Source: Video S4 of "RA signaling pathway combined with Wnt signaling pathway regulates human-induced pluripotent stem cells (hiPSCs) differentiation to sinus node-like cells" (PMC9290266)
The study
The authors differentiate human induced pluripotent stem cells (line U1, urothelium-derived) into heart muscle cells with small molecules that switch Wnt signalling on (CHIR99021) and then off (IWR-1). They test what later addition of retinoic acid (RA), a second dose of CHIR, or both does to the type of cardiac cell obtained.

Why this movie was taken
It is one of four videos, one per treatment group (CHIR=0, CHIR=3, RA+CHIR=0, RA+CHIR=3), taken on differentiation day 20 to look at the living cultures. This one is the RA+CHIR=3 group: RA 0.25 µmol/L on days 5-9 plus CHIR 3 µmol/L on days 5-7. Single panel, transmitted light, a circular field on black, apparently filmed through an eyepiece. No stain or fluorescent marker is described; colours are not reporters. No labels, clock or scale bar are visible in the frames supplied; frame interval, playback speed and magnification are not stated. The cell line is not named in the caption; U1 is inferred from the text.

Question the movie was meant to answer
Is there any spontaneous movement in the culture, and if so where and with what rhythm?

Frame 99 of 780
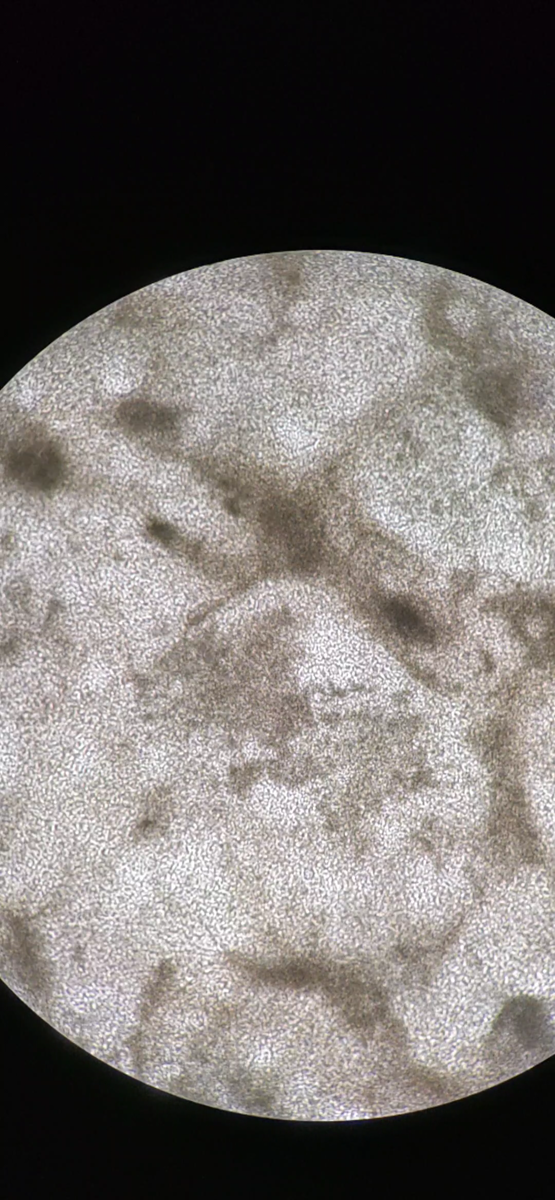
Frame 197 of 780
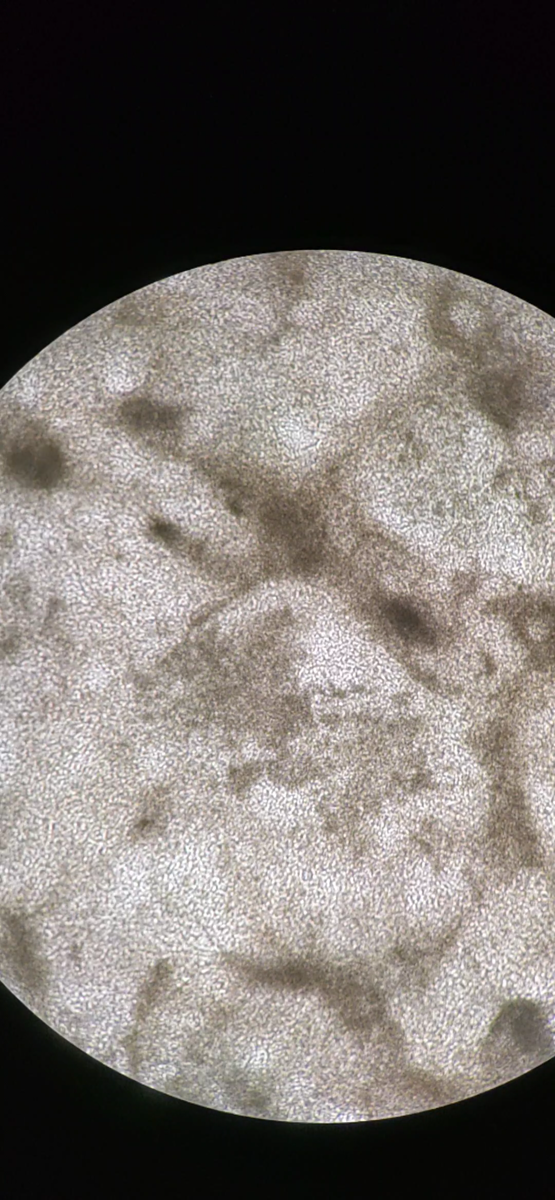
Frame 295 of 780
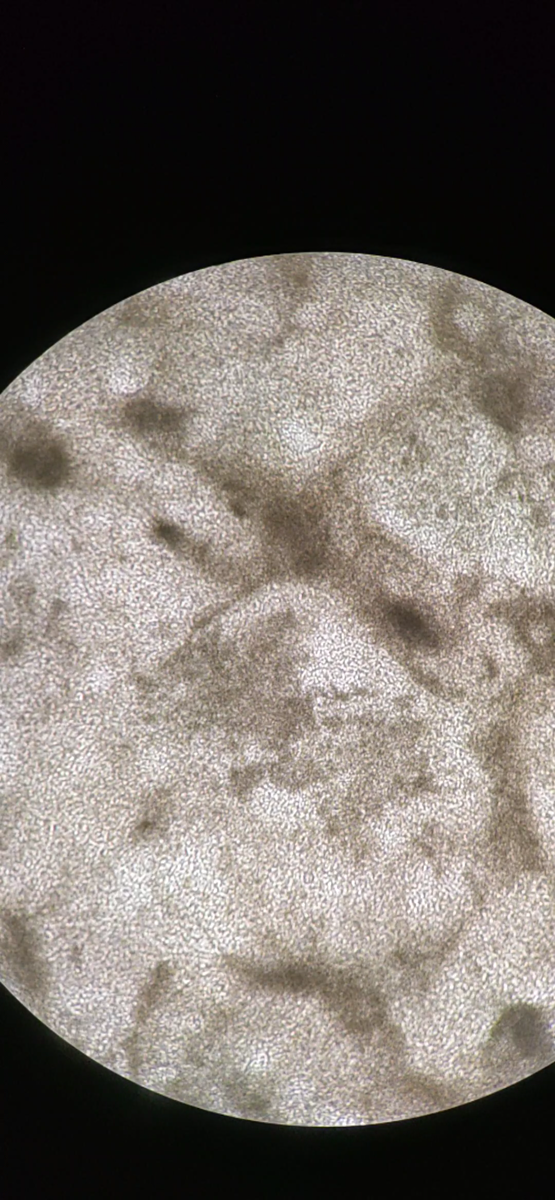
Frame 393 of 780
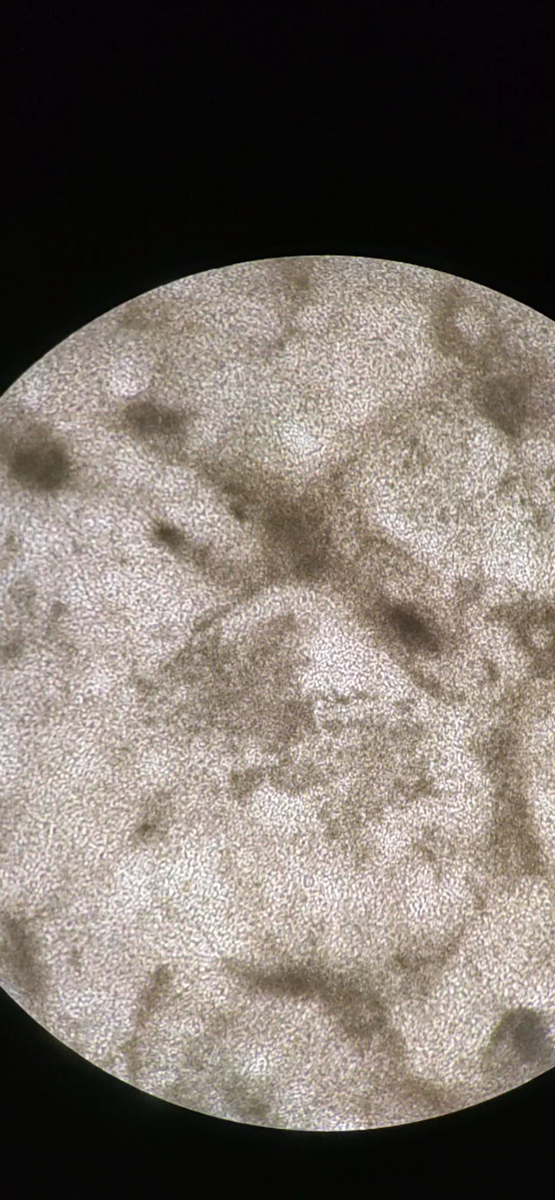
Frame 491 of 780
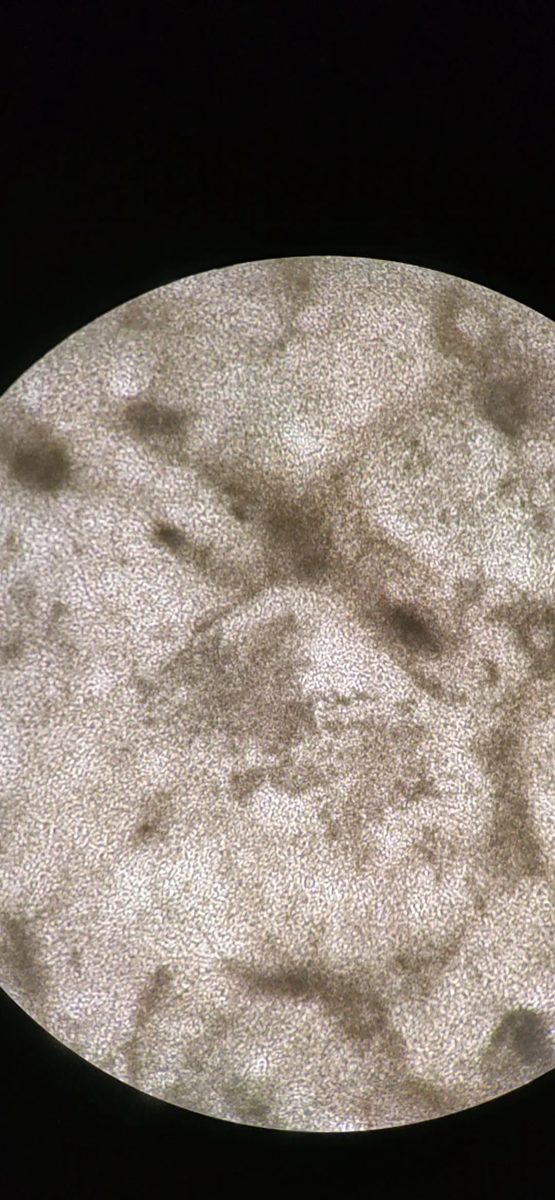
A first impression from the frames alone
The early beats are themselves ordered: they alternate seven and eight beats apart, as if a hidden clock of about 124 frames were running. My notes list early beats at frames 52, 168, 302, 418, 553 and 669. The spacings are 116, 134, 116, 135 and 116 frames, a strict 7-8-7-8-7 alternation in beats. All other intervals stay close to 17 frames. One event repeating about every 123-124 frames and seen only at the next beat would give this series, with every early beat within about half a cycle of the fitted line. Biologically it could be a second, slower or mostly blocked driving site, or a slow calcium or membrane cycle that periodically brings the lead cells to threshold early. The same series would arise if the camera lost two or three frames at a fixed period, so the regularity makes an artefact more testable and does not favour biology by itself. A strictly periodic frame loss should fall at varying phases of the beat. The notes place the jumps in the rest, as contraction begins, which would argue against it if true for all six. Two clock periods would add one more early beat only after the movie ends, so the series cannot be extended here.

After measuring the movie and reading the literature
Early heartbeats arrive every seven or eight beats
In one film of stem-cell-derived heart muscle, 6 of 41 measured beat intervals are clearly short, and these early beats come alternately seven and eight beats apart; the slightly long beat interval that follows each one suggests a real rhythm in the tissue and not lost video frames, but the cause is untested.

The test that would settle this, the original frame timestamps, is not available, and there is one film of this group. What follows is limited to that film.

The culture contracts as a sheet, first on the left and about four frames later on the right. Away from the early beats the rhythm is very steady: 16.96 frames, spread 0.1, in 22 intervals. Six of 41 intervals are 1.7 to 3.3 frames short. The first reader's frames are right to about one or two frames, and so is the order: 5 of 5 gaps follow 7, 8, 7, 8, 7 beats.

Could the video have lost frames? The best evidence against it is the beat that follows. The next interval is longer than average in 6 of 6 cases on the leading side, clearly so in 5 (p=0.004, or 0.0005 by rank). Deleting two or four frames from rest in 17 normal cycles did not lengthen the next interval at all. Loss at a fixed period would fall in opposite halves of the cycle, but 6 of 6 lie in rest, and encoder keyframes, every 30 frames, do not match. Two of three companion films are regular. Some results point the other way. On the right side the longer interval is clear in only 4 of 6. One long interval near the start has no early beat before it. If slow drift is allowed, the steps come near whole frames. I leave about 15% for artefact.

What sets the order is not shown. The reader's clock near 124 frames fits only to about six frames. A second, slower, shielded pacemaker of 19.3 frames fits 6 of 6 times to 0.4 frames, and matches the finding that beats after longer gaps are less early. But its advantage over chance, once gaps of 7 and 8 are granted, is about 1 in 20, and simple simulation never alternated. I found no second site: as a group, early beats spread in the normal way and rest showed no hidden twitch, in a search without a positive control. Gaps held to 7 or 8 are hard to get at random; strict alternation over five gaps is not (6%).

The paper reports mean beat frequency only. The nearest paper I opened explains parasystole from resetting of human iPSC heart cells under light pacing. What is left as new is one spontaneous ordered series in an undriven culture. A timestamped recording of several minutes with voltage or calcium imaging would decide.

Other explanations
Frames lost at a fixed period, about 3%: spacings are unequal, and a 7.5-beat period would put alternate losses half a cycle apart, whereas 6 of 6 fall in rest. Encoder keyframes come every 30 frames and do not match the early beats.
Frames lost irregularly, or removed because resting frames look alike, about 12%: for it, all six in rest and near-whole-frame steps when drift is allowed; against it, the longer next interval and the deletion control.
Random ectopy: five gaps all 7 or 8 has probability about 1e-5 at this rate (my geometric estimate). But the strict alternation alone, given gaps of 7 or 8, is 2/32 = 6% by chance, so alternation as such is not established.
A visible second focus inside the field: not supported. Right-left delay of early beats +0.11 frames, permutation p=0.06; no rest-phase motion at 19.28 frames above other periods, a weak negative because no positive control for a focal twitch was run. A focus near the lead region or off the left edge is not excluded.
Camera movement: subtracted as median shift; the pattern is coherent over 332 of 459 tiles.

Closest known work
Nearest, opened in passages: PMC12900431, phase response curves of hiPSC-cardiomyocyte spheroids used to explain modulated parasystole. Same: human iPSC heart muscle reset by a second clock, with patterned early beats. Differs: the second clock was light stimulation, or a clinical focus. Left as new: a spontaneous ordered series of early beats in an undriven culture, once, without a proven second clock.
PMC8802108, opened in passages: irregular inter-beat intervals in hPSC-cardiomyocytes, described as stochastic and drug-related.
PMC10915086, opened in passages: murine stem-cell pacemaker cells on electrode arrays; no ordered premature beats in what I read.
Not opened, abstracts seen: PMC9541716 and PMC12666964, PMC5684290, PMC8178324: beat variability, clinical parasystole, synchronisation. Older chick-heart resetting work is known but was not retrieved by my search.

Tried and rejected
Keyframe alignment: no match. Moved activation site in early beats: none clear, p=0.06. Hidden 19.28-frame twitch in rest: nothing above other periods. Weaker contraction of early beats: left 0.92-1.16 v normal 1.10 +/- 0.06, no consistent change. Camera drift as an independent clock: by inspection too slow to show a 2-3 frame loss. Simple protected-clock simulation: constant 7 or constant 8, not alternation. Whole-number step test: dropped as evidence, because its result depends on whether drift and the long next interval are modelled. Cannot be run here: timestamps, longer recording, voltage or calcium imaging.

